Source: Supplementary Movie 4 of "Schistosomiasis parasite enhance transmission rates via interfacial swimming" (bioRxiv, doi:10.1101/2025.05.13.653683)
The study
The authors film cercariae, the short-lived free-swimming larvae that leave infected snails and penetrate human skin, in the laboratory and in water from a field site in Senegal. They combine imaging with physical models to ask how the larvae move and search for a host.

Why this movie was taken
It records the positions and movements of many cercariae in a small, simple container. A polystyrene spectrometry cuvette (1 cm square cross-section, 1×1×4 cm) of artificial pond water is filmed horizontally from the side, with the air-water interface near the top. Cercariae (body about 0.5 mm long) are probably Schistosoma mansoni (NMRI) shed from Biomphalaria glabrata. No stain, fluorescent marker or treatment is mentioned; they show as pale objects on a dark background under LED ring lighting. Single view, opening with a title card. Playback is labelled 10× real speed; scale bar 1 cm. The exact duration, and which replicate this is, are not stated. The supplement's caption list is numbered one off from the text; the match rests on the cuvette view.

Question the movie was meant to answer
How are cercariae distributed over the depth of the water, and how do they move there?

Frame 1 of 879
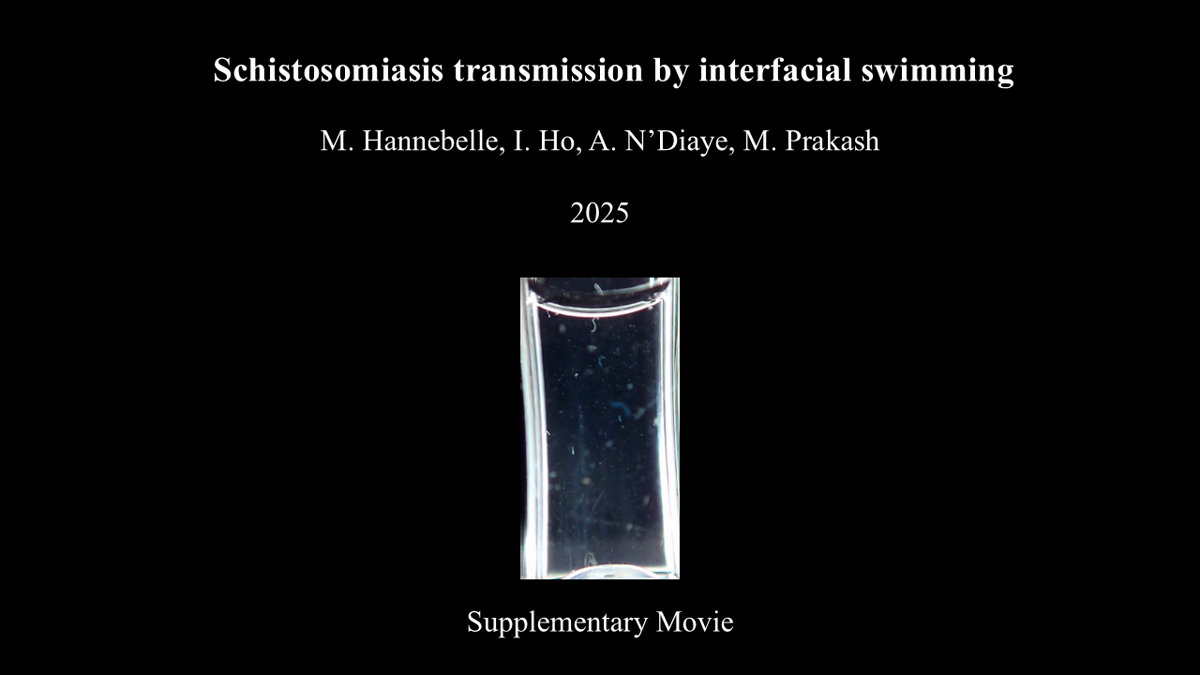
Schistosome cercariae are non-feeding larvae that live on stored glycogen and must find skin within roughly a day, so where they wait in the water matters for both infection and energy use. Each has a head carrying suckers and the glands used for penetration, and a muscular tail ending in a fork. Other work shows that the tail beats from side to side to drive the larva, typically tail-first and upward when no host is near. Because the body is denser than water, it sinks whenever the beating stops. Depth should therefore depend on the balance between swimming bursts and passive sinking, and on whether larvae can rest at a boundary. The cuvette tests this by offering open water, walls, a floor and an air-water surface, apparently without host cues.

This opening image is a still on a title card, so it gives no evidence of swimming or sinking. Small pale specks and short streaks are scattered through the water column, some near the meniscus, and a few are about the right length for cercariae. Forked tails cannot be resolved, and several longer curved objects, about a millimetre or more, are probably fibres or debris. The title names interfacial swimming, but this frame alone does not show accumulation at the surface.

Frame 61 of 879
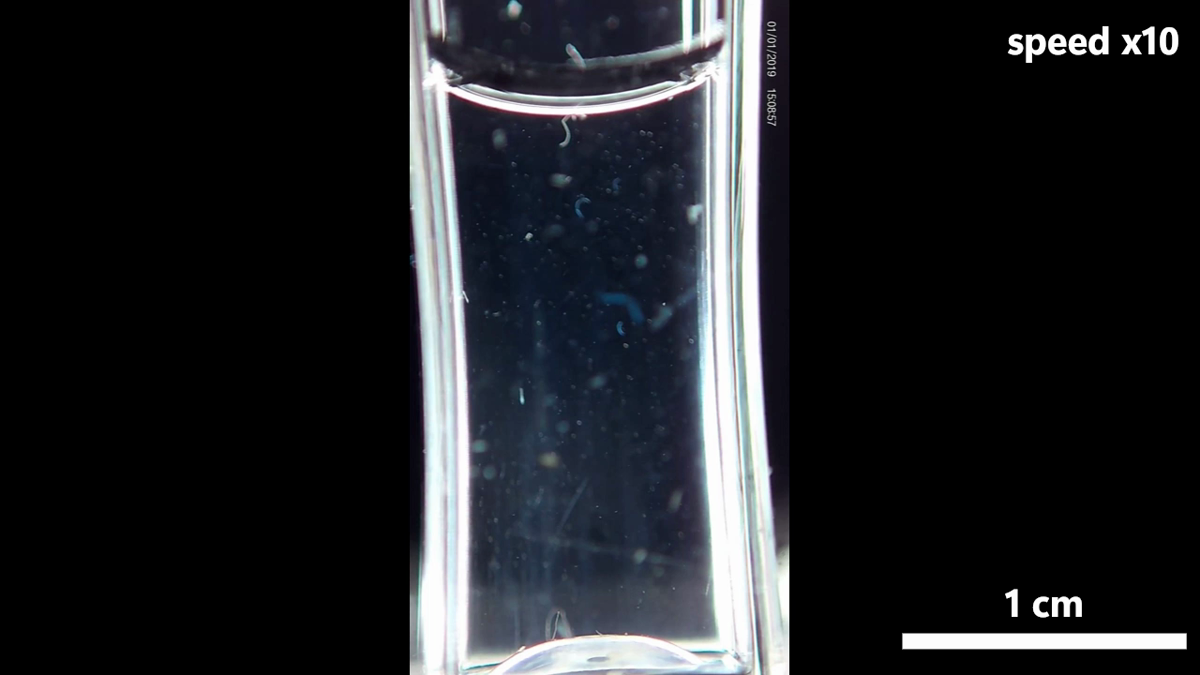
The pond water now appears at full size, but the cercariae's swimming cannot yet be read. The title still shows this same cuvette, taken at an unknown interval from this frame, so the comparison gives neither speed nor direction.

Most of the pale objects keep the same positions relative to one another, including the long curved fibres and a half-millimetre streak at mid-depth. Free cercariae should drift, sink or swim, so these are probably fixed debris or wall marks, unless the two pictures are nearly simultaneous. This weakens my earlier reading of the specks as scattered through the water column. A few small marks do differ, near the meniscus and along one side wall, and these could be larvae that moved, though they cannot be matched as individuals. No surface layer of cercariae can be identified yet; sustained movement will be the better test of which objects are alive.

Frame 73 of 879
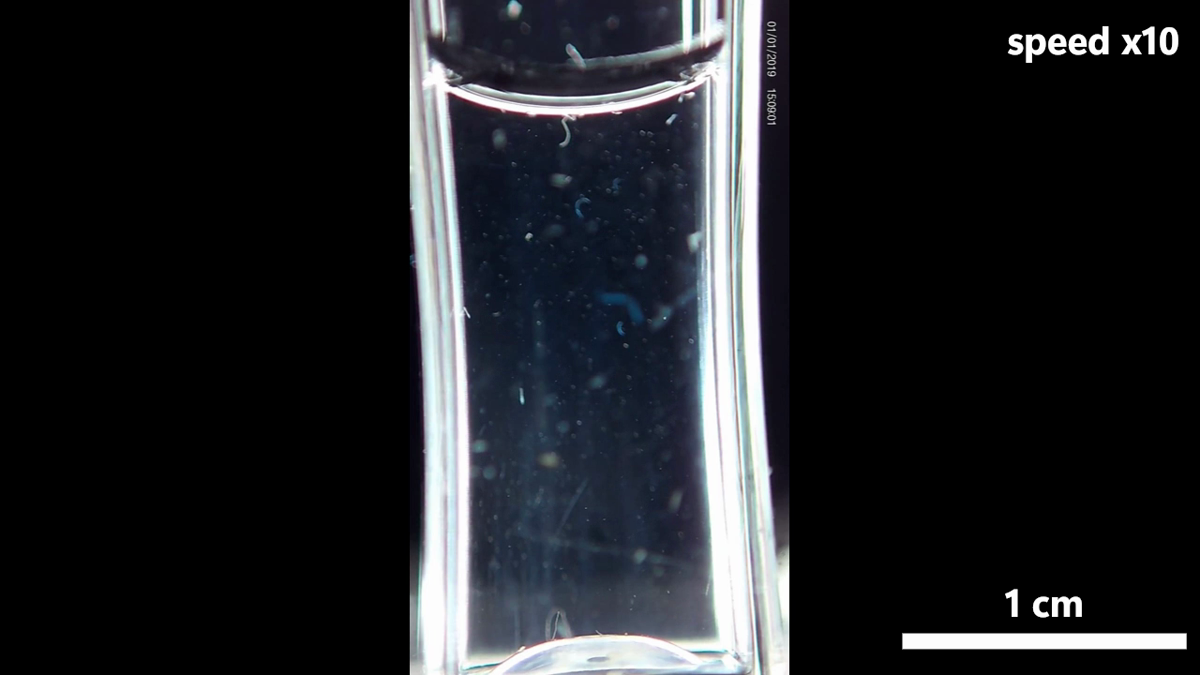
Cercariae are already swimming along the air-water interface while others sink below it. Under the meniscus one short body runs sideways about 1.7 mm in 2 seconds and another runs the opposite way, both near 0.8 mm/s, far too fast for drift, so these are probably larvae swimming horizontally at the surface.

At the same time a body about 0.4 mm long leaves the meniscus near one side wall and drops about 0.5 mm in the 4 seconds on the clock, 0.12 mm/s. It is probably sinking with its tail mostly still, and its swing from near vertical through horizontal to oblique could be tumbling or occasional strokes. Two more probable larvae are sinking in the deeper water: a small oblique body beside the far wall at about 0.09 mm/s and a blurred one beside the nearer wall at about 0.16 mm/s.

The fibres and the streak at mid-depth have not moved, which fits fixed debris. Sizes here follow the drawn scale bar; by that bar the water is only about 6 mm wide, so if the cuvette is really 1 cm across, all lengths and speeds are at least 1.4 times larger.

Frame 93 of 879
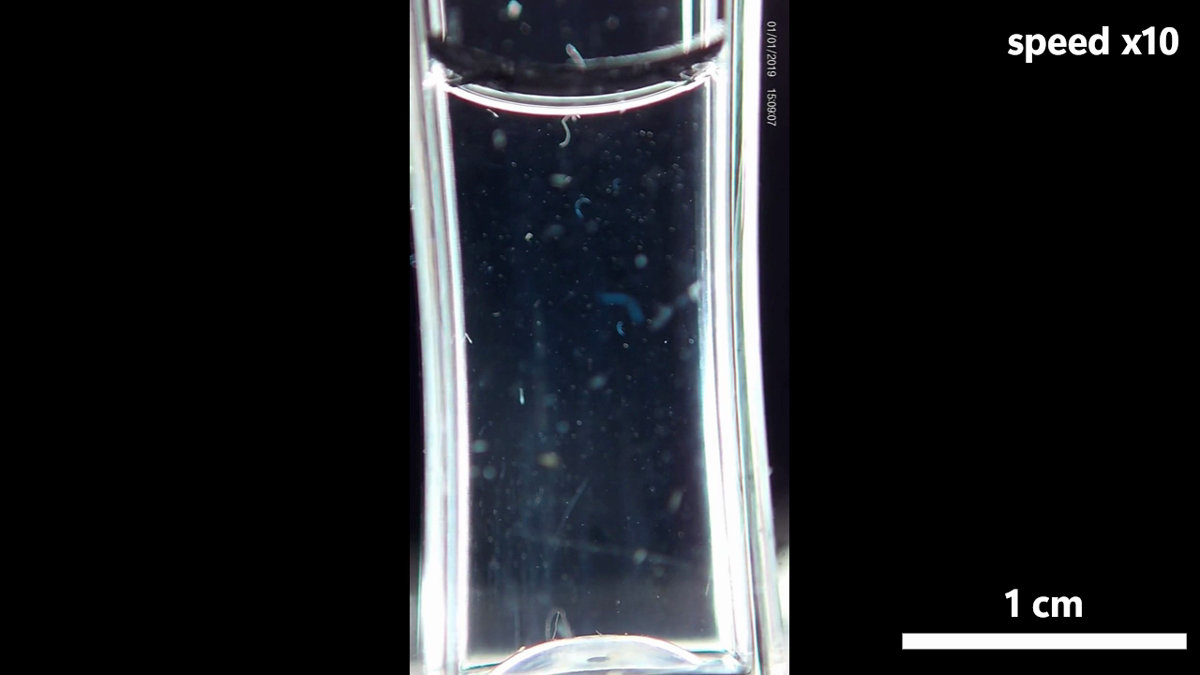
The probable cercaria near the side wall switches from sinking to climbing, as expected of a larva that alternates passive descent with bursts of tail beating. It drops about 0.2 mm more over 2 seconds while turning near vertical, then rises about 0.9 mm in the next 2 seconds, over 0.4 mm/s, and merges with the meniscus. A denser-than-water larva needs thrust to do this. A second short body lies just above it and the two draw together on the way up, so their identities could be swapped.

Under the meniscus several short bodies, some in close pairs, run sideways in both directions near 0.8 mm/s. Larvae at the surface are therefore swimming along it, not simply resting there.

Lower down, the oblique body beside the far wall and the blurred body beside the nearer wall keep sinking, at about 0.09 and 0.18 mm/s. A tiny bright particle on the blurred body's side sinks about 0.5 mm in under 7 seconds, but finer specks on the oblique body's side rise. The water itself is therefore moving slowly, and in different directions at the two walls.

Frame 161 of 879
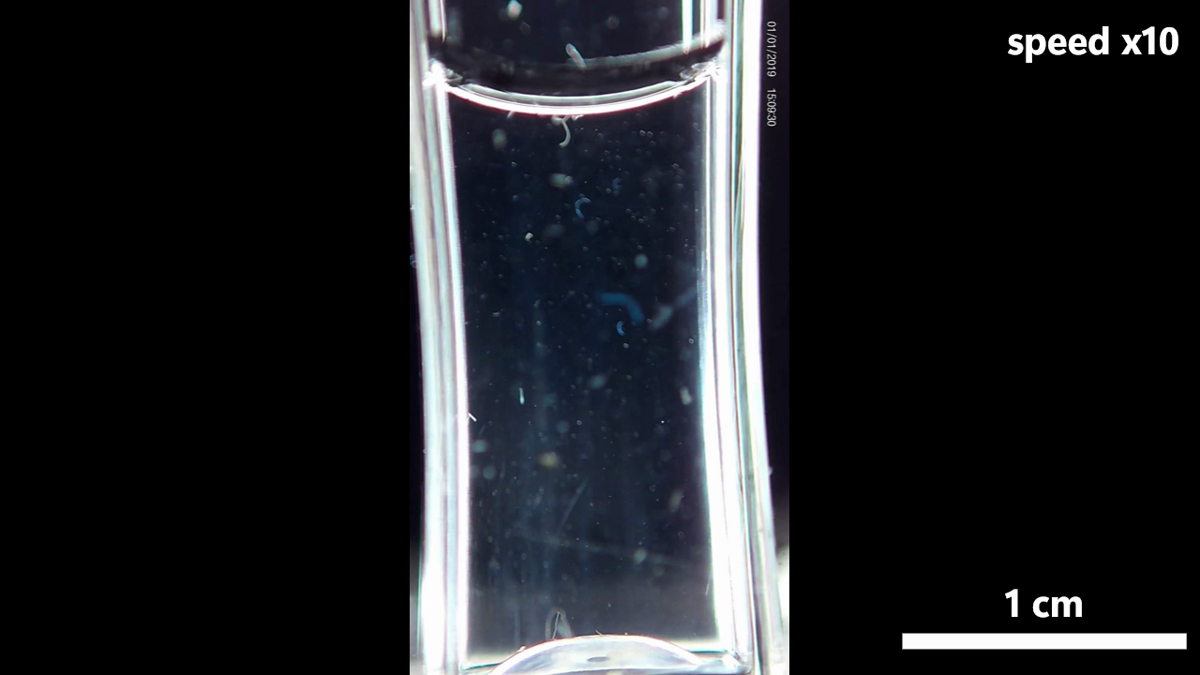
Two cercariae sink through deep water with little sign of swimming, and slow convection does not explain it. Fine specks trace one closed loop that fills the water column, rising at about 0.1 mm/s on the side of the oblique larva, crossing below the surface and descending at about 0.08 mm/s on the other side. The oblique larva drops about 1.8 mm in 23 seconds, 0.08 mm/s, beside water that rises. If that flow bathes it, it is falling through the water at nearly 0.2 mm/s, as a resting, denser-than-water body would; specks at other depths in the cuvette might not share its flow.

At the opposite wall the blurred larva sinks faster, about 0.18 mm/s for 17 seconds, roughly twice the downward flow there. In the last few seconds it turns, moves away from the wall and rises over half a millimetre against that flow, so it has probably resumed tail beating.

Meanwhile short bodies keep appearing and running along the underside of the meniscus. Larvae therefore hold the interface by swimming there while others sink, although individuals cannot be followed for long.

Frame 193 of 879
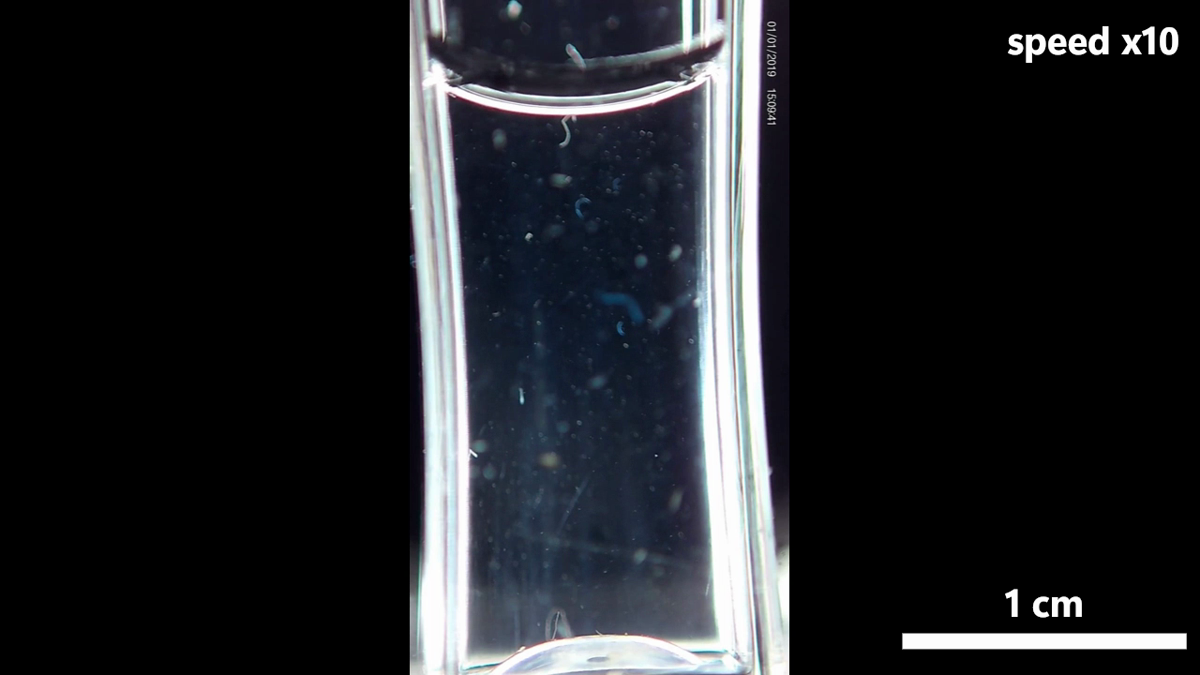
The blurred larva that had just turned upward now climbs against slowly descending water, strengthening the case that its tail is beating. It rises about 3.3 mm in 11 seconds, averaging 0.3 mm/s, but unevenly: near 0.37 mm/s for the first 8 seconds, then a slip back of about 0.25 mm, then upward again. Such stop-start progress fits bursts of beating in a body that loses height when thrust stops, although its tail is too blurred to see. It is still nearly 4 mm below the surface. A second body comes up beside the same wall below it in the last few seconds.

At the opposite wall the oblique larva keeps sinking at about 0.08 mm/s against the rising side of the convection loop. Well above it, a blurred body also sinks, at about 0.1 mm/s, and is more than 2 mm below the meniscus by the end. Resting larvae are thus found at several depths, not only near the floor.

Short bodies still appear and run under the meniscus, then become hard to distinguish. They may be hidden by the bright interface, so their disappearance does not show that larvae left it.

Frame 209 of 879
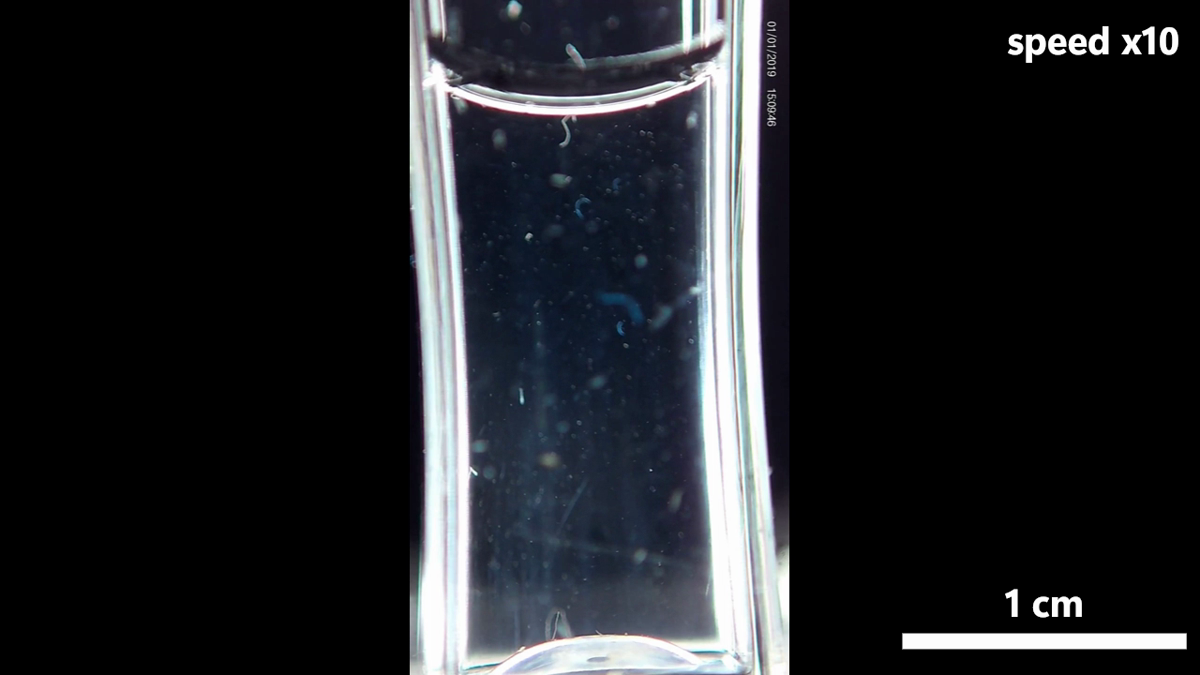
The climbing larva is now swimming steadily. It rises about 3.1 mm in 5 seconds, near 0.6 mm/s and about twice its earlier average, against water that descends on this side. It no longer stalls, so its tail is probably beating almost without pause, and it ends less than 1 mm below the interface.

The second bright body, beside the same wall near mid-height, rises about 0.6 mm in 2 seconds, then slips back about 0.5 mm at nearly 0.2 mm/s and changes tilt. This fits a short burst of swimming followed by sinking. Its reversal while the climber keeps rising shows that a current at this wall is not carrying both.

Across the cuvette the oblique larva keeps sinking at 0.08 mm/s, and the blurred body higher up that wall sinks another 0.5 mm at 0.1 mm/s, both beside water that rises. They remain apparently passive while the two opposite are active, so larvae only millimetres apart are in different phases of the swim-and-sink cycle. Short bodies still shift and tilt under the meniscus.

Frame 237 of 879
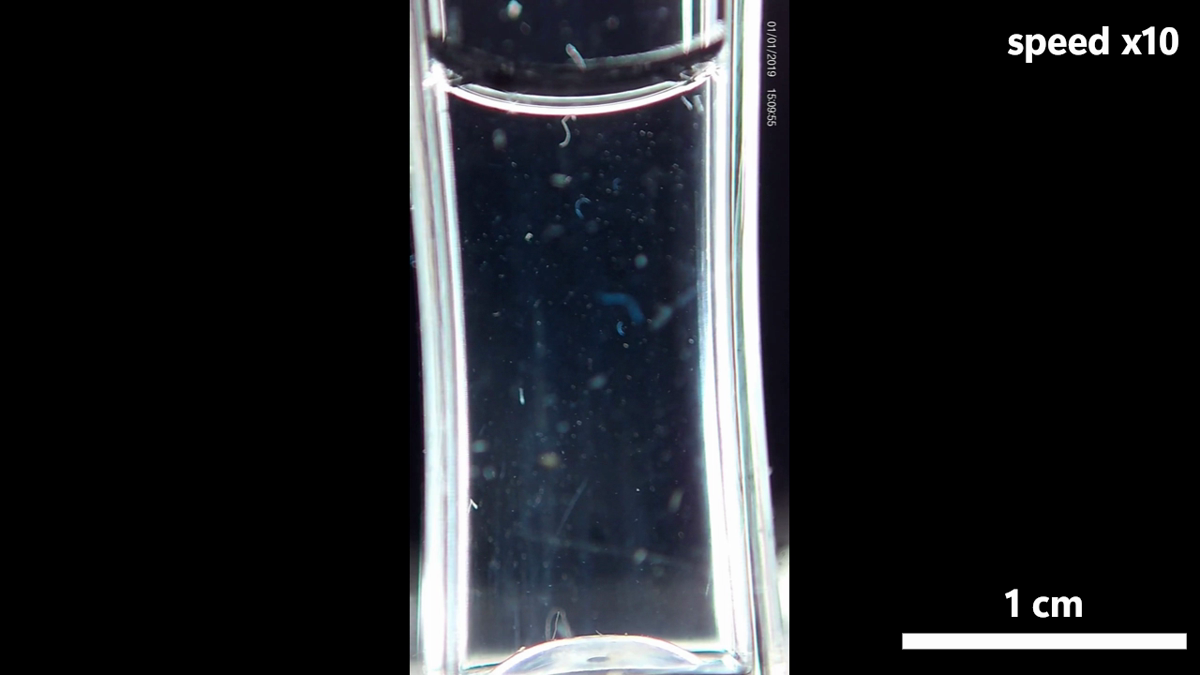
Three cercariae climb to the air-water interface within 9 seconds. The blurred climber covers its last millimetre and reaches the meniscus in about 1 second. The second body beside the same wall stops slipping and climbs from mid-height; it is lost in the wall's glare for 4 seconds, then reappears just under 2 mm below the corner on the line its earlier speed predicts, and reaches the meniscus in about 3 seconds. Its whole rise is about 4.3 mm at 0.5 mm/s, against the descending water, so it is probably one larva beating steadily. The two parallel bodies now at the corner could be two larvae or one and its wall reflection.

At the opposite wall the blurred body that had been sinking also reverses. It rises about 2.6 mm in 4 seconds, 0.64 mm/s, several times faster than the upward flow there, and is then lost at the interface. A slow descent is therefore a pause that larvae can end abruptly.

The oblique larva does not join them, sinking about 0.7 mm at 0.08 mm/s. The tiny particle falls about 0.4 mm and drifts inward as the convection loop turns along the bottom.

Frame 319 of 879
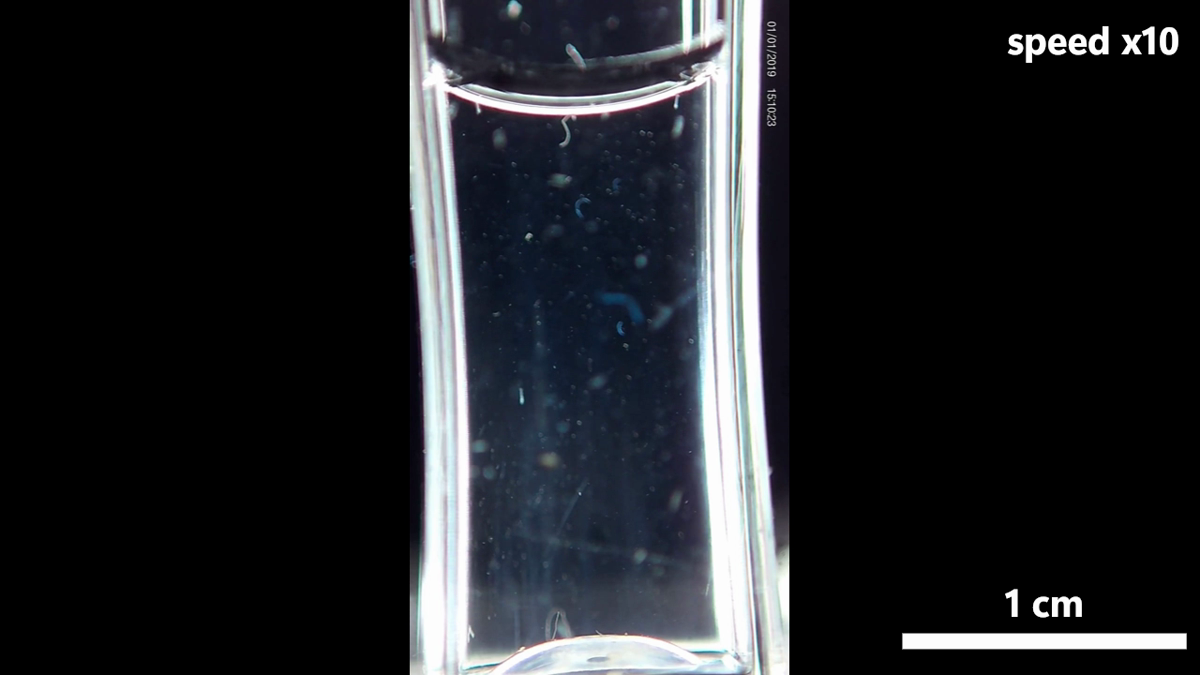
A cercaria makes a U-shaped excursion from the interface and swims back to it. About 7 seconds into the interval a bent body dives from just below the meniscus near one wall, curves through a lowest point about 1.5 mm down, and returns to the surface 2.9 mm away in 6 seconds. It keeps near 0.65 mm/s the whole way, downward as well as upward. Sinking cannot do this, so it was swimming throughout, and larvae can leave the surface under power as well as by stopping.

Other short bodies run and tilt along the underside of the meniscus on both sides and near its middle, and at the end some hang near-vertically just below it. Reflections may double some, but their spread makes one repeatedly seen larva unlikely.

The oblique larva sinks another 3 mm in 27 seconds and is about 0.6 mm above the floor. It speeds up from about 0.10 to 0.12 mm/s low down, where the rising flow beside it weakens. This supports passive sinking that the water had been slowing. The tiny particle only sweeps sideways along the bottom of the convection loop.

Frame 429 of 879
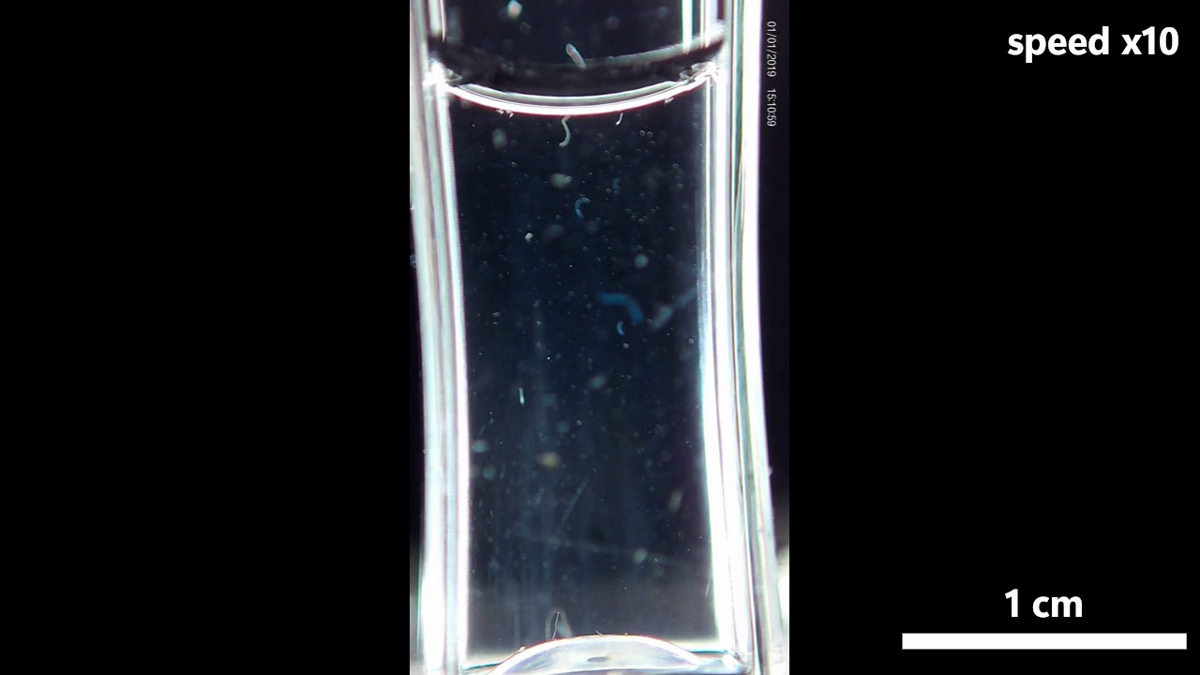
A cercaria restarts from the floor and two climb the whole water column to the surface. The oblique larva reaches the floor about 5 seconds in and fades into its glare. About 2 seconds later a larva swims up from the same spot, so it is probably the same animal, and its long descent was a reversible rest. A second larva leaves the floor beside it within 2 seconds.

Both rise about 12 mm in roughly 20 seconds, at about 0.7 mm/s while moving, five times the fastest water flow seen, so rising water helps only slightly. Their bodies are bent differently from one moment to the next, as expected of side-to-side tail beats. The larva beside the wall leads, then stops for about 4 seconds some 2.4 mm below the meniscus; the other, farther into open water, passes it. They are therefore independently powered, not one larva and its reflection. Both end within a millimetre of the surface.

Under the meniscus an out-of-focus body keeps its place to within about a third of a millimetre for over 20 seconds while its orientation keeps changing, probably a larva holding station with repeated small strokes.

